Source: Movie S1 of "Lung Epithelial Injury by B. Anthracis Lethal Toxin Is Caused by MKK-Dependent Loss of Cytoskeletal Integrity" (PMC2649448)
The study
The authors expose cultured human airway epithelial cells to Bacillus anthracis lethal toxin, a protease that cuts MAP kinase kinases, and examine barrier function, the cytoskeleton, cell shape and cell behaviour.

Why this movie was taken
It is the untreated control, to be compared with a movie of toxin-treated cells. The cells are normal human bronchial epithelial cells (NHBE, primary, passage 3–5) on collagen-coated coverslips. They were starved of supplements and washed, and medium containing growth factors was added everywhere in the dish (no gradient) just before imaging. No toxin or inhibitor was given. Single-panel bright field with a 20× objective; there is no fluorescent marker, so the grey levels report no particular molecule. One image per minute for 2 h; the printed counter runs from 00 to 120, which matches minutes. Scale bar (black, lower right) 20 µm.

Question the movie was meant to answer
How do the shape, edges and position of an untreated airway epithelial cell behave over two hours after growth factors are added?

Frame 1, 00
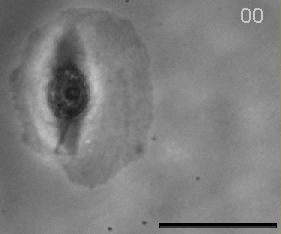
This is a single human bronchial epithelial cell, isolated from neighbours and gripping collagen, probably mainly through integrins. In the airway such cells sit in a sealed sheet, but when the sheet is wounded they flatten and crawl to cover the gap. In other motile epithelial cells, growth factor receptors activate Rac and PI3K, Arp2/3-driven actin assembly pushes a thin lamellipodium forward, new adhesions anchor it, and myosin II pulls the body and rear along. MAP kinase pathways help adhesions and protrusions turn over, and lethal toxin cuts the kinases that feed them. This untreated cell shows the normal behaviour, and because the growth factors are uniform, any direction must come from the cell itself.

At the start the cell is well spread, roughly 25 by 30 µm, with a thick spindle-shaped body holding the nucleus (the dark round spot is probably a nucleolus) surrounded by a thin lamella. The cell is already asymmetric: its lamella is broad and smoothly curved on one flank but narrower and more ragged on the other, with the body's long axis lying across that difference. This resembles a crawling keratocyte, so the broad side is probably the front, but one frame cannot show movement.

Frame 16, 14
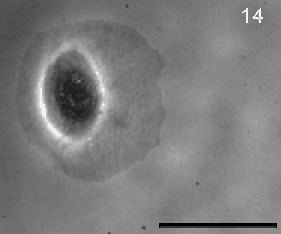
The cell is pulling its thick body together while keeping most of its thin lamella spread. The body shortens from about 22 to 15 µm and widens. The forked strands anchoring one tip fade as it draws in, mostly by clock 11, and the sharper, brighter halo suggests a taller body with steeper sides. Probably myosin II shortens actin bundles along the long axis as the attachments at the tips let go, so cytoplasm gathers around the nucleus. The nucleolus is harder to see, perhaps because the nucleus has lifted out of focus. Early mitotic rounding is possible, but the persistent lamella argues against it.

The broad lamella advances about 2 µm through small, uneven bulges, probably local bursts of actin assembly. The opposite margin draws in about 1 µm and smooths, and the cell narrows along its long axis. This supports the broad side as the front, though slowly: about 0.15 µm per minute, with the body barely following.

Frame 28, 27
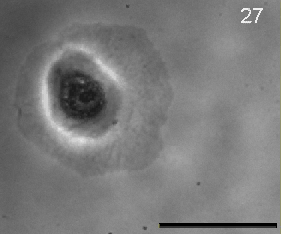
The cell body is now starting to follow its front. Its front-facing side spreads about 3 µm into the broad lamella while its rear side shifts only about 0.5 µm, and the nuclear region moves about 1 µm the same way. By clock 25 to 27 the bright halo has faded along part of that side, so the steep shoulder there has probably flattened into a ramp of cytoplasm running into the lamella. Actomyosin tension between the body and the front adhesions could pull it forward, though local relaxation of the cortex would look similar.

The nuclear region becomes rounder and the nucleolus is clear again, which further weakens the mitotic rounding idea.

The front slows while this happens. A stretch that had lagged between two bulges fills in by up to 2 µm, but the bulges themselves hardly move, so the average is 1 µm or less, under 0.1 µm per minute. The lamella beyond the body's two ends draws in slightly, by 1 µm or less. The rear margin has stopped retracting, probably because its adhesions still hold. The cell is therefore lengthening slowly from front to rear and has not yet moved as a whole.

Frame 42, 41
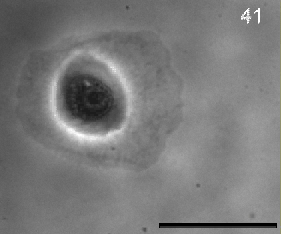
The cell body is now moving forward as a unit, while the rear lamella stays anchored and is left stretched behind it. The nucleolus and the body's rear side advance about 1.5 µm and its front-facing side somewhat less. The rear margin barely moves, so the thin sheet behind the body lengthens by about a quarter. The steep front shoulder, marked by the halo, rebuilds gradually from about clock 32, so the earlier flattening was temporary rather than a lasting ramp. Probably actomyosin pulls the nucleus and cytoplasm forward and rounds them up again.

The front adds nearly 2 µm, still unevenly, while both flanks draw in by 1 to 2 µm. From about clock 36 one flank turns concave between the front and the rear lobe, as expected of an edge under tension between adhesions, perhaps along an actin bundle. The cell is longer and narrower, with a clearer front-rear axis; full translocation still awaits rear release.

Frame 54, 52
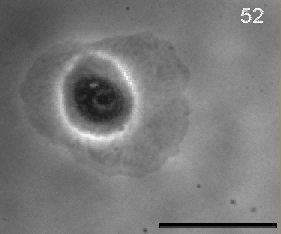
The cell has begun to move as a whole: its rear margin, held for about 25 minutes, has crept forward just under 1 µm while the front gains about 1 µm at its middle. Front-to-rear length therefore stays near 28 µm instead of growing. The body and nucleolus move fastest, about 1.3 to 1.7 µm. The rear slides in gradually rather than snapping free, which suggests that small adhesions let go or slip a few at a time under myosin II tension.

The leading edge changes how it advances. Its two shoulders push out 2 to 3 µm and fill in earlier ragged stretches, leaving a shallow cleft between two lobes by clock 51 to 52. Actin assembly has probably become stronger there than at the middle, though it could still swing back.

The rear corner rounds off, and the opposite flank becomes concave behind the spreading front lobe. Together the flanks now form a slight waist, consistent with tension between front and rear adhesions. The body also loses its pointed tip and becomes more oval.

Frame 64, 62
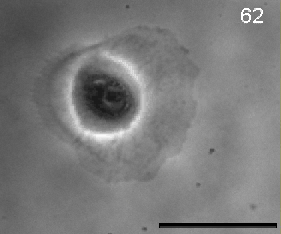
The cell's rear is now releasing in earnest, so front, body and tail all travel together. The rear margin barely moves until about clock 56, then draws in faster, totalling roughly 2 µm by clock 62, most of it in the last five minutes. The body and nucleolus advance about 1.6 µm and the front about 1.5 to 2 µm, so the cell has translocated with its length still near 28 µm. The acceleration suggests that as some rear adhesions fail, the rest carry more myosin II-driven load and let go sooner.

Both rear flanks also pull in, narrowing the tail, and one edge thickens into a dark band running back from the front lobe. This is probably bundled actin or folded membrane in the retracting sheet.

The front's middle catches up and largely fills the cleft, so the stronger shoulder growth was temporary. Its sides spread about 1.5 µm in total, giving a wider fan ahead of a shrinking tail.

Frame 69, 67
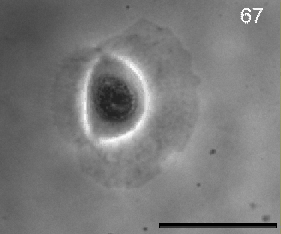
The cell's tail is now retracting faster than its front advances, so the cell shortens as it moves. The rear margin pulls in about 3 µm over five minutes, fairly steadily and with no single snap, while the front's middle barely moves. Front-to-rear length drops from about 28 to 25 µm. This supports rear adhesions failing in succession under contractile load. Faint parallel lines fringe the tail and span part of the strip it has just vacated around clock 63 to 66; they are probably retraction fibres, thin membrane tethers to adhesions that have not yet let go.

The body's rear side follows by about 2 µm, its front side by less than 1 µm and the nuclear region by about 1 µm. The body is therefore squeezed from behind into a D shape, with a straighter rear side and a sharpened tip. Actomyosin tension running across the cell behind the nucleus could do this. The dark band along the rear flank shortens to a small knot near that tip as the sheet around it draws in.

Actin-driven spreading has probably shifted to the front's two sides, which each push out roughly 1 µm, making the cell wider than long. The small notch in the front persists.

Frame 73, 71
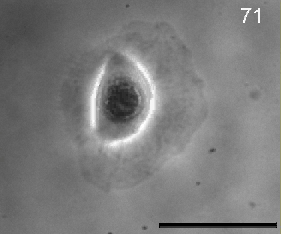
The cell's front and rear now move at about the same speed again, so the whole cell glides forward without shortening further. The rear margin draws in fairly steadily by about 1.4 µm in four minutes, roughly half its recent speed. The front's middle, almost stalled before, gains just over 1 µm unevenly, keeping length near 25 µm. Probably some built-up tension was spent as the tail shortened, and actin assembly at the middle has picked up; the front notch grows shallower.

The body's rear side keeps pace with the rear margin while its front side advances about 1 µm, so the squeeze from behind continues, though more gently. The body's tip swings forward nearly 2 µm, turning the D into a teardrop, and the dark knot merges into it, as if contracted sheet were being reeled into the body. The dark nuclear region looks smaller and rounder, from compression by surrounding actomyosin or merely a change in height relative to focus.

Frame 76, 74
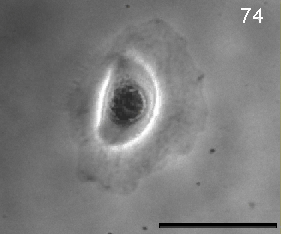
The cell's body and rear keep moving forward while the middle of its front almost stops, so the cell shortens again, to roughly 23 to 24 µm. The rear margin, the nuclear region and both sides of the body each advance about 1 µm in three minutes. The body keeps its width, so the earlier squeeze from behind has eased. Traction on existing front adhesions could sustain this movement without new protrusion at the middle.

Protrusion probably continues beside the stalled middle: one front shoulder gains about 1 µm and the notch fills by clock 72. The nearby flank draws into a narrower peak. On the opposite flank, small dark thickenings appear at the lobe's edge from clock 72; one persists while another comes and fades. The lobe becomes more angular, with a sharper dent beside the front. The thickenings are probably ruffles, where poorly attached lamellipodium folds up, though sheet bunched by contraction could look similar without an actin or adhesion marker.

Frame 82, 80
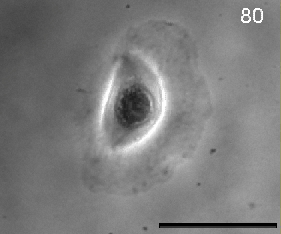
The cell glides forward at a roughly constant length, about 23 to 24 µm, while its lamella spreads more strongly at the sides than at the middle of its front. Front, body, nuclear region and the faint rear margin each advance about 1 µm in six minutes, so protrusion and rear release are nearly balanced, though slow.

The shrinking tail also leaves something behind. A small dark spot forms at its edge around clock 75 to 76 and stays fixed on the collagen as the tail withdraws, drawn out toward the cell by 79 to 80. It is probably a stubborn adhesion keeping a scrap of membrane; in other cells integrin-rich points on retraction fibres stay stuck to the matrix in this way (PMC5674152). Debris caught there is less likely but possible.

The side lobe that bore the small thickenings grows forward by 2 µm or more beside the front, making the dent there much shallower. Its thickenings fade within minutes and others appear elsewhere along the edge, which supports brief ruffling. The opposite lobe rounds from a peak into a broad fan as the flank behind it draws in. Actin assembly has probably shifted toward both sides again.

The body's blunt second end sharpens, mostly after clock 76, turning the teardrop into an almond with a tip toward each side lobe. Actomyosin tension across the cell could draw out these tips.

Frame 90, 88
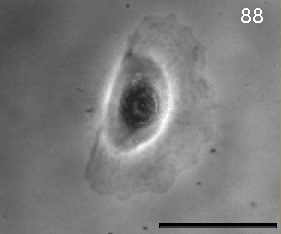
The cell has nearly finished drawing in its tail, and now takes the crescent shape of a crawling keratocyte, with the body at the rear and a fan of lamella ahead and to both sides. The thin sheet behind the body is almost gone, shortening the cell to roughly 21 µm. From about clock 83 a dark, straight edge appears between the body and one side lobe. By clock 88 the rear outline runs almost continuously along the body from lobe to lobe. A contractile actomyosin bundle, stretched between adhesions in the lobes, probably holds that edge taut; in fish keratocytes stress fibres link left and right adhesions this way (PMC6050267).

As the last patch of tail dissolves, it condenses around clock 82 into a second dark spot that stays on the collagen and by 88 is drawn out toward the body. The first spot has begun to fade where it was left. Both fit small adhesions that outlast the sheet around them.

Body and nucleus advance about 1 µm, but the front's middle only about 0.5 µm. One lobe grows 1 to 1.5 µm, and the margin becomes scalloped with dark folds, some lasting several minutes. Local protrusion therefore remains active, probably with ruffling where adhesion is weak.

The body's recently sharpened end rounds off and the rear halo softens, so that pull has probably relaxed and the body flattened slightly.

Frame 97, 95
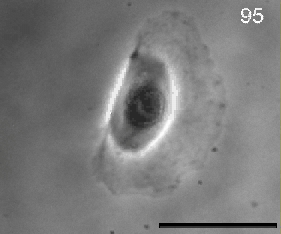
The cell keeps crawling as a crescent, and its front now outpaces the body. The middle of the front advances about 1.3 µm, mostly after clock 91, and fills its indentation into a smooth arc. The nuclear region moves about 0.7 µm and the body's front side about 0.5 µm, so the lamella ahead of the body widens by nearly 1 µm. Actin assembly has probably recovered at the middle, where protrusion had slowed. The larger folds give way to small dark dots just inside the margin. One is a particle that has lain still on the collagen ahead of the cell since about clock 59 and that the margin has now reached; the others are perhaps remnants of ruffles.

The body's rear side advances about 0.9 µm and straightens, narrowing the body slightly. The spot still tethered behind it thins and fades, so the last visible hold of the old tail is probably letting go. One side lobe's trailing corner pulls in about 1 µm, while the knot where the rear edge meets the other lobe becomes compact and darker. This fits renewed tension in a rear actomyosin bundle. The sharper, brighter halo from clock 93 suggests a taller, steeper body, reversing the earlier softening, though a small focus change could contribute.

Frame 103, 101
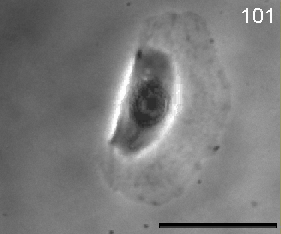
The cell now glides as a balanced crescent, with front, nuclear region and rear each advancing about 1 µm in six minutes, so its front-to-rear length barely changes. The rear edge tightens at the same time. From about clock 96 to 98, the rounded rear end of the body is drawn into a sharp corner opposite the dark knot, and a straight edge comes to span the two. The dark band trailing into the adjoining lobe fades, and that lobe's rear corner pulls in about 1 µm. This supports a taut rear actomyosin bundle, probably now anchored at both corners, although body cytoplasm flowing into the corner as the lobe's sheet retracts could contribute.

The same lobe's outer margin still spreads about 1.4 µm, and the opposite lobe's front shoulder advances similarly. Both margins become smoother with fewer folds, so protrusions are probably adhering better and ruffling less. The body's front side gains only about 0.5 µm, so the body narrows further.

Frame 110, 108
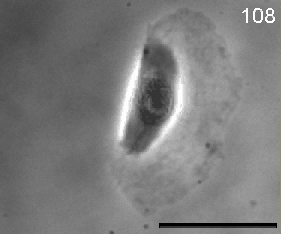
The cell's edges speed up slightly while its nucleus keeps its pace. The front's middle gains about 1.6 µm and the rear edge about 1.5 µm in seven minutes, but the nuclear region advances only about 1 µm and the body's front side under 0.5 µm. The body is therefore squeezed further from behind into a narrow bar, lengthening toward one side lobe, and the dark nuclear region turns from round to slightly oval. Rear actomyosin probably drives this.

The recently sharpened rear corner blunts between about clock 103 and 105 and moves forward about 1.6 µm, so its anchorage has probably slipped while the rear edge stays straight and taut.

Most front growth comes after clock 106, when one side lobe also extends a pointed tip by nearly 2 µm and the margin becomes uneven again. The particle that the front met around clock 91 to 95 stays near the margin until about 105, then moves inward about 1.2 µm in three minutes while dark folds gather around it. The cell has therefore taken hold of it. Retrograde actin flow, which in other cells drags particles bound to the surface away from the edge, would explain the direction and the speed of about 0.4 µm per minute.

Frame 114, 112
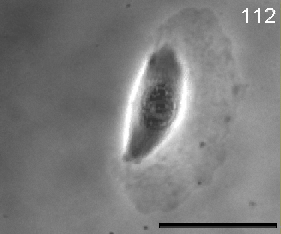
The cell keeps gliding forward, but its body also slides sideways, toward the side lobe away from the dark knot. The knot, long the corner where the rear edge met its lobe, moves about 1.7 µm forward and toward the body's middle, and that lobe's trailing corner pulls in about 1.3 µm. The opposite end of the body pushes out by over 1 µm and sharpens, while the nuclear region advances about 0.6 µm and shifts nearly 1 µm toward it. Probably the adhesion at the knot slipped, leaving actomyosin tension stronger toward the other end and drawing the body into a spindle.

The front gains roughly 1 µm, faster than before. New dark folds appear at its middle around clock 111 to 112, probably ruffles, while the recent pointed tip on the side lobe rounds off. The captured particle moves just over 1 µm further inward, slowing by clock 111, while a nearby speck beneath the lamella stays fixed to the substrate. That strengthens the case for transport by retrograde flow.

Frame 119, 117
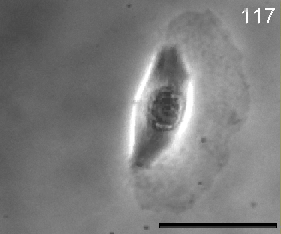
The cell glides on faster, and its front now advances unevenly. The middle and the shoulder on the knot side gain 1.5 to 2 µm in five minutes, while the next stretch barely moves, leaving a shallow dent. The middle's folds mostly give way to a smoother margin by clock 116 to 117, with one dark fold left about 2 µm behind the edge. Probably actin-driven protrusion filled in around the ruffles.

The nuclear region advances about 1.3 µm and the rear edge 1 to 1.5 µm, so body and front stay well coupled. The body's knot-side end narrows and the knot fades as that lobe's trailing corner pulls in, while the other tip moves another 1.3 µm toward its lobe. This continues the sideways pull, probably by actomyosin. The rear edge bends slightly near its middle, so tension may no longer be uniform along it.

The particle carried behind the front stops moving inward and drifts about 0.7 µm sideways. In other cells actin flow slows behind the lamellipodium, which could explain the stop. The sideways drift shows that it is not simply stuck to the collagen.

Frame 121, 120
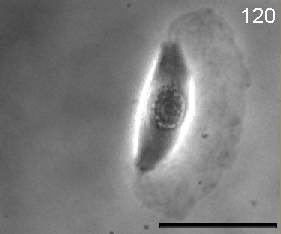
The cell's front evens itself out while the body slows and stretches. The dent in the leading edge advances almost 2 µm, mostly after clock 118, while the bulge beside it slips back about 0.7 µm, leaving a smoother arc. Actin assembly has probably shifted into the lagging stretch, with the bulge poorly anchored.

The nuclear region moves only about 0.5 µm and the rear edge 0.5 to 0.8 µm. The bend in that edge disappears, so tension along it has probably become even again. Both ends of the body extend by roughly 0.7 µm; the one-sided pull has become more balanced. The captured particle drifts another 0.7 µm sideways with little inward motion, so retrograde flow alone does not explain its later path; movement with the cell surface or inside the cell could.

Over two hours the untreated cell has built a front-rear axis, released its tail and carried its nucleus about 16 µm without a gradient. Continual edge turnover with coupled rear release is the behaviour to compare with toxin-treated cells; this movie alone cannot show which steps need MAP kinase signalling.

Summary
An isolated bronchial epithelial cell crawls by coupling growth at a thin front to release of its rear. Probably Arp2/3-driven actin assembly pushes the lamella out, integrin adhesions hold it, and myosin II brings body and tail along. At clock 00 the cell is already asymmetric, with a spindle-shaped body lying across a broad lamella. By 14 the body contracts while the lamella stays spread. The front then advances while the rear holds, stretching the cell from about 24 to 28 µm by 41 to 52. The rear creeps by 52 and draws in quickly after 56, fastest around 62 to 67, without one sharp snap. Its last part leaves two small dark spots on the collagen, probably adhesions that held on. By 88 the tail is nearly gone and the cell is a keratocyte-like crescent. From 88 to 120 it glides with a taut rear edge, probably an actomyosin bundle, while protrusion and ruffle-like folds shift along the front. The body lengthens into a spindle again. Measured against substrate specks, the nucleus travels about 16 µm.

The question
The movie answers this clearly for one cell. The cell polarizes further, remodels its margin continually and moves almost straight toward its original broad side. At 00 it is about 24 µm from front to rear and 30 µm across; at 52 it is longer and narrower, about 28 by 25 µm; at 120 it is a crescent about 20 by 35 µm. Frames 52 and 74 show the rear lamella shrinking, and 101 and 120 the steady crescent. As a control for untreated cells it is only partial: one cell, no frames before growth factors, and no molecular marker. A second untreated cell in the same study also becomes a crescent by pulling in one edge, so the end shape is not unique to this cell. Neither can show that growth factors caused the movement or that MAP kinases are needed.

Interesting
1. The front speeds up only gradually, from about 0.09 µm per minute in the first 20 minutes to about 0.16 in the last, while the rear moves about 2 µm by 52, then about 8 µm by 74, peaking near 0.5 µm per minute. Faint fibres behind the tail and the two spots left from about 76 and 82 suggest that a few adhesions outlast the rest. Rear adhesion, rather than protrusion, may limit early translocation. Moderately sure; image paxillin and integrins with traction forces, and inhibit myosin II or calpain.

2. The direction matches the asymmetry at 00 and persists for two hours without a gradient. A polarity present before imaging may be self-sustaining, perhaps through the rear bundle. It is not required: the second untreated cell starts nearly round and picks its rear only after about 20 minutes. The path is clear, but the cause is a guess; film many cells before and after growth factor addition, with Rac and myosin reporters, and cut the rear edge by laser.

3. The spot behind the front is a particle, not a ruffle. It lies still on the collagen from about 59, meets the margin around 91 to 95, and after 105 is carried inward more than 2 µm at about 0.4 µm per minute, then sideways, while another speck beneath the lamella stays put. The early inward path fits retrograde actin flow. The cell may carry it on its surface or take it up. Sure that it is a particle, unsure of its fate; add fluorescent beads with actin and membrane markers.

